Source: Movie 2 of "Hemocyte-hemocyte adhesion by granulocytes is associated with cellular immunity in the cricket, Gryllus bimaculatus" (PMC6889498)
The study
The authors sort cricket hemocytes into types by size and shape, then culture them outside the animal and film how they behave with bacteria or beads, to find out which cells take part in cellular immune responses.

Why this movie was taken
Non-fluorescent Sephadex beads were added to mixed live hemocytes as large foreign targets that are easy to see by differential interference contrast (DIC) microscopy. Other cultures received E. coli or small latex beads, or nothing. The movie is a single greyscale transmitted-light panel, with no stain or fluorescent marker. The large round objects are the Sephadex beads (120 µm across in the results; 50-150 µm in the methods); the much smaller cells are hemocytes, of types not labelled here. Cultures were kept in Schneider's insect medium with serum at 25 °C. The paper gives time in minutes after bead addition, but no clock or scale bar is visible in the frames supplied, and the frame interval and total duration are not stated.

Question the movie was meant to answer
How do cultured hemocytes behave around large foreign beads over time, and do the positions of cells and beads change?

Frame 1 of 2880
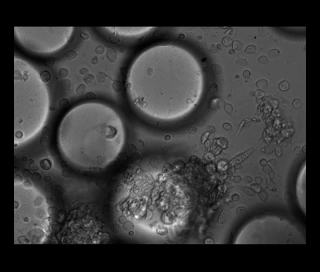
Hemocytes are the circulating immune cells of the cricket, here removed from the body and given targets far too large for any one of them to engulf. In other insects, such targets are handled by encapsulation: some hemocytes recognise and stick to the surface, often releasing adhesive material, then others are recruited, flatten and build a multicellular sheath, sometimes with melanin. Sephadex beads are inert cross-linked dextran and cannot move themselves, so the movie tests whether hemocytes settle on them, gather around them, or pull them about.

The cells are already unevenly engaged. One bead carries a thick, rough mass of hemocytes that extends off its flank, and two other dense clumps lie nearby, while most beads hold only a few cells or none. Some cells that appear over beads may instead lie on the dish floor beneath them. Many hemocytes remain single and round or oval, but a few have polarised: a long spindle-shaped cell spans the gap between the loaded bead's cell mass and a neighbouring clump, and another cell has a thin process reaching toward a neighbour. Such cells could probably transmit traction. The clumps may be early capsules, or aggregates formed by clotting during bleeding; one frame cannot distinguish these.

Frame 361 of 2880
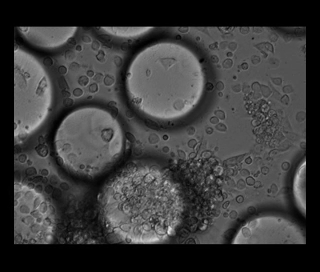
Hemocytes are probably starting to rearrange the beads they adhere to. The loaded bead has moved about a third of its radius toward the clump wedged between it and the lower-left bead, mostly between frames 101 and 201. The smaller bead shifted toward that clump too but stayed the same distance from the loaded bead, so the two probably touch or are tied together. The lower-left bead swung toward the loaded bead and back, ending almost where it began. The large upper bead barely moved, so uniform drift is unlikely. Adherent cells contracting their actomyosin could supply the force, though settling or convection remains possible.

The lumpy clusters seen through the loaded bead kept their place while its edge moved past them, then gave way, mainly between frames 121 and 181, to a broader carpet of distinguishable cells. They probably lie between bead and dish, where they flattened as the bead settled or rolled over them. The small clump beside the bead has joined its flank mass, suggesting recruitment partly by aggregate fusion.

The spindle cell's bridge to the far clump, and a second thin strand that spanned the same gap from about frame 121 to 301, have both been lost, and the spindle cell has shortened. Flattened, angular cells now fringe that clump, and one crawled across the upper bead's outline, on or beneath it. Most beads remain sparsely covered.

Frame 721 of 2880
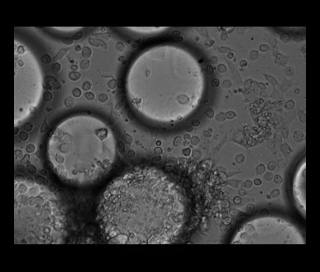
Hemocytes on the loaded bead are probably turning a patchy carpet into a coat. Its visible face has gone from separate rounded cells to a finer, more continuous layer, and its rim is rough and slightly wider, by about 8%, as expected if cells flatten and pack together, although some of that layer may lie between the bead and the dish. The flank mass has loosened, with pointed cells fanning out at its edge, so it may be feeding that coat. The lower-left bead has gained a similar rough covering, making early encapsulation more likely than passive clotting, although only for these beads.

The lower-left bead has now moved about a quarter of its radius toward the loaded bead, mostly after frame 421, so the gap around the wedged clump has narrowed while the loaded bead stayed almost still. The smaller bead kept shifting toward that clump without changing its distance from the loaded bead. Yet the far-left and upper-left beads have moved away, so traction toward this group cannot explain all the movement; pulling by unseen cells or local drift is possible.

The far clump loosened, then extended toward the flank mass, where spindle cells now stretch into the gap, partly renewing the lost bridge.

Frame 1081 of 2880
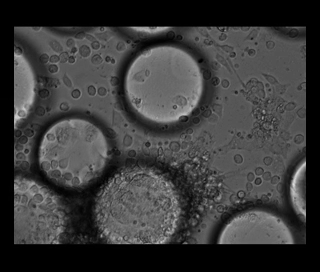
Hemocytes are extending the reaction to a third bead while the established coat on the loaded bead holds. On the smaller bead, an angular cell and a neighbouring cluster spread into thin, granular patches, and more round cells collect at its lower edge, though some may lie on the dish beneath. The spreading cell sent a straight process to the bead's rim, then flattened until barely visible. This bead moved mainly after frame 841, closing further on the lower-left bead. The loaded bead's outline has kept its width, but its cells are harder to resolve, which fits continued flattening better than tightening of the whole coat.

Contacts remain provisional: a spindle cell above the smaller bead stretched to touch a round cell, then shortened without moving it. The far clump retracted and split into rounded cells and a granular remnant, so the renewed bridge did not last, although another spindle cell now reaches it. The lower-right bead approached the flank mass until about frame 910, then partly retreated. Other beads also shifted by unequal amounts, so local drift may add to cell traction.

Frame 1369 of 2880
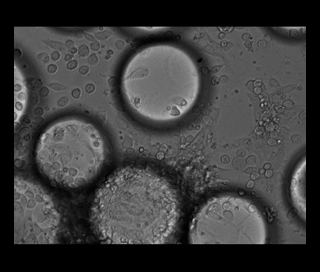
Hemocytes are probably hauling the lower-right bead into the group, reversing its earlier partial retreat. It travelled about two-thirds of its radius toward the loaded bead and its flank mass, mostly before about frame 1177, then slowed as it met them. The other beads shifted much less, so common drift cannot explain this move; contraction of cells linking the bead to the flank mass is the likelier cause, although the links are hidden in the dark gap. The flank mass is now shorter and squeezed between the two beads.

Rough material lines the newly joined rim, so contact may let cells transfer. Several rounded or spreading cells now appear over a face that was almost bare, but a pair of them kept its place while the bead moved across, so some were probably already on the dish and only came into view. By the end a fine, branched process crosses that face.

Elongated cells have lined up between the flank mass and the upper bead, as expected under tension. Within the upper bead's outline, an angular cell stretched toward the edge into a tapered shape, but few cells joined it, and it may lie on the dish beneath. The spindle cell's link to the far clump was lost again.

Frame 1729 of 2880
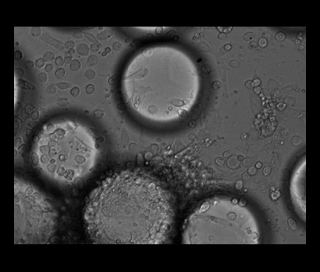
Hemocytes appear to have tied several beads into one mechanical unit. The loaded and lower-right beads moved the same way by similar amounts, about a fifth of a radius, keeping their narrow gap, while the upper and far-right beads hardly moved. The smaller bead shifted in that direction too and the lower-left bead slightly, so the cells between them probably transmit force. The nearly bare far-left bead also moved outward, so a pull from beyond the field or local flow could contribute. Cells seen through the loaded bead moved less than half as far as its edge, so part of that apparent coat is probably held against the dish.

The flank mass is no longer just being squeezed. It has spread toward the upper bead and along the lower-right bead's rim, sending out long, pointed processes. A long spindle-shaped cell also reaches from the flank-mass side across the lower-right bead, its tapered process running toward the far edge, on or beneath the bead. The upper bead still recruits few cells.

The smaller bead weakens my picture of a steadily maturing coat. One granular patch contracted into a compact clump, and more rounded cells became distinct, while a straight, fibre-like process persisted from about frame 1489. Its cells may be rounding up or being replaced, but bead rolling or a focus change could also expose different cells.

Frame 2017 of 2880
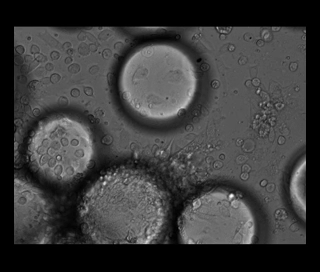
Hemocytes still seem to bind the lower beads together, but the group now pivots instead of creeping as one block. The loaded and smaller beads shifted slowly outward, whereas the lower-right bead swung toward the flank mass by about a fifth of its radius, mostly before frame 1866, while keeping its distance from the loaded bead. That fits a pull from the flank mass on a bead held at one side; shared drift may still add to the slow movement. The upper bead instead swung away and back twice, furthest near frame 1873, and returned by frame 1921, so cell tethers there are probably weak.

Thin, spread cells seen through the upper bead's face kept their place while it swung, so they probably lie on the dish beneath it.

The long process across the lower-right bead was lost by about frame 1846. On the smaller bead, the compact lower clump dispersed and the fibre-like process faded, leaving mostly separate rounded cells, although its rim looks rougher. Coating is thus uneven: the loaded bead keeps its dense layer, while the lower-right bead gains cells mainly along its rim near the flank mass.

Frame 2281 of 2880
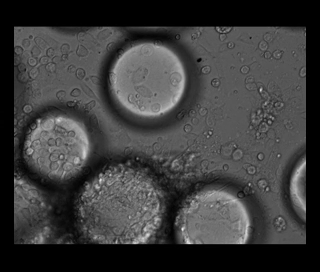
Hemocytes appear to be extending the coat from the flank mass onto the lower-right bead. Rough material now covers more of its upper rim facing the loaded bead, rounded cells at the top have become indistinct, and fine straight strands cross the rim to an outlying cell, suggesting spreading and tension. The flank mass has withdrawn its pointed processes and shrunk into the gap between these beads, probably by contracting or feeding cells into the coat.

The loaded, lower-right and smaller beads crept the same way, so their linkage persists. The upper bead moved over twice as far the same way, mostly between frames 2105 and 2200, then stopped. The flank mass's processes were withdrawing, so they probably did not pull it; flow or unseen cells could have. Spread cells seen through it stayed put as it passed, supporting their place on the dish.

On the smaller bead, cells pack closer together and line more of the rim. Several cells in the middle of its face did not follow the bead, so they probably sit on the dish beneath it, and only those at the rim are clearly attached. The loaded bead's coat looks coarser, so it is still remodelling rather than finished.

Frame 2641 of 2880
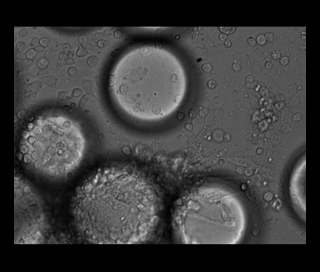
Hemocytes are now stretching out where the lower-right bead meets the dish, as well as packing its rim. Long, straight, tapering processes that were faint earlier now span its face and converge near the far side, while the rough material facing the loaded bead has thickened. The processes kept their place while the bead shifted slightly, so they probably belong to flattened cells on the dish or pinned under the bead, instead of a coat carried on its surface. Their straightness still suggests tension.

The loaded, lower-right and smaller beads moved together again, mostly after frame 2521, with their gaps kept. The upper bead instead jumped sideways between frames 2341 and 2401, then crept back, so it still lacks a firm link. Beneath it, one thin, spread cell stayed put, whereas a leaf-shaped neighbour rounded up and moved toward the bead's edge.

My suggestion that the flank mass was being used up now looks too simple: it has regained a fringe of cells toward the upper bead, and elongated cells again trail toward the far clump. On the smaller bead, cells briefly lengthened around frame 2581, then became less distinct, perhaps by flattening together.

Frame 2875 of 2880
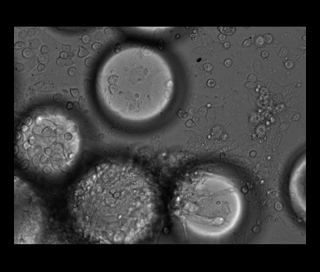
Hemocytes are probably still drawing the lower-right bead into the group, and it no longer moves simply as part of a locked unit. It climbed about 0.4 of its radius toward the flank mass, mostly after frame 2758, and rose further than the loaded bead while keeping its narrow gap, as if pivoting around shared adhesions. Its bright disc also narrowed and its dark margin widened, so it may have been lifted from the dish, or thickened round its sides with cells. The flank mass shortened again, so contraction there may supply the pull.

The tapered processes and small cells seen through this bead barely moved with it, so they probably lie on the dish or under a rolling bead. The rough coat seems to reach farther inward, but partly because the bead shifted across cells that stayed behind. One process now ends in a rounded tip, perhaps a cell body.

The upper bead slid steadily toward the smaller bead without acquiring a coat. Thin and rounded cells stayed put as it passed, as expected of cells on the dish; one other rounded cell moved with it, so may be attached.

Distinct rounded cells persist on the smaller bead, weakening my suggestion that they were flattening together, though several central ones are probably beneath it. The movie therefore ends with encapsulation uneven, and no clear melanisation.

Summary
Cricket hemocytes meet beads too large to engulf, so they adhere in groups, spread and probably pull. At frame 1 the reaction was already uneven: one bead carried a dense cell mass while its neighbours were nearly bare. Clusters seen through that bead flattened mainly between frames 121 and 181, and by frame 721 it had a rough, wider rim and a more continuous layer across its face; the lower-left bead was also rough with cells. The lower-right bead moved toward the flank mass, mainly between frames 1081 and 1177, and rough material then built up on the side facing that mass. From about frame 1369 the loaded, smaller and lower-right beads shifted as a linked group, with the lower-right bead pivoting toward the flank mass around frames 1729-1866 and again after frame 2758. The flank mass repeatedly extended and shortened, so cell adhesion and actomyosin contraction probably supply the force. The upper bead never gained a coat, although it moved. Many cells seen through the beads did not travel with them, so they probably lie on the dish or under the beads; the rims give the better evidence of attachment. Encapsulation was therefore local, reversible in places and unfinished, without clear melanisation.

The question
Partly answered. Hemocytes and beads clearly change position. Cells gather into rough rims on some beads (frames 1, 721, 2281 and 2875), and the lower-right bead joins the loaded bead (frames 1081 to 1369), then climbs toward the flank mass by frame 2875. The far-right bead and a speck on the dish hardly move, which argues against uniform drift. The movie does not prove that hemocytes cause the movement: the links lie in dark gaps, the nearly bare far-left bead moved outward to the edge of the field, and the upper bead moved without a coat. In companion movies without Sephadex beads, hemocytes also gather into dense masses joined by strands, and in one of them the masses merge and compact, so clumping alone is not a response to these beads. The movie also cannot identify the cell types, give rates in minutes, or separate traction from local flow without cell-free beads.

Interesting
First, the lower-right bead's rough rim began where it met the flank mass, while the upper bead stayed nearly bare despite nearby cells. Attached hemocytes may seed new coats by contact. I am moderately confident in the pattern, less so in the cause. Place bare beads touching or just apart from coated ones, and track labelled cells.

Second, long, straight processes crossed the view through the lower-right bead twice (about frames 1396-1786 and 2641-2875), and late on they stayed put as the bead climbed. They could be contractile cells anchored to the dish, cells pinned under a rolling bead, or clot fibres. I am confident they did not move with the bead but unsure what they are. Image in three dimensions with actin and membrane stains, cut strands with a laser, and inhibit myosin to see whether they recoil and whether beads stop moving.

Third, the loaded and smaller beads kept their spacing to within a few per cent through the whole movie, and the loaded and lower-right beads did so once they met, even while the lower-right bead pivoted. Hemocytes may hold beads at a fixed contact while pulling from one side. I am confident in the spacing, less so that cells rather than packing of touching beads maintain it. Mark the beads' surfaces to measure rolling, and release adhesion during filming to see whether they separate.

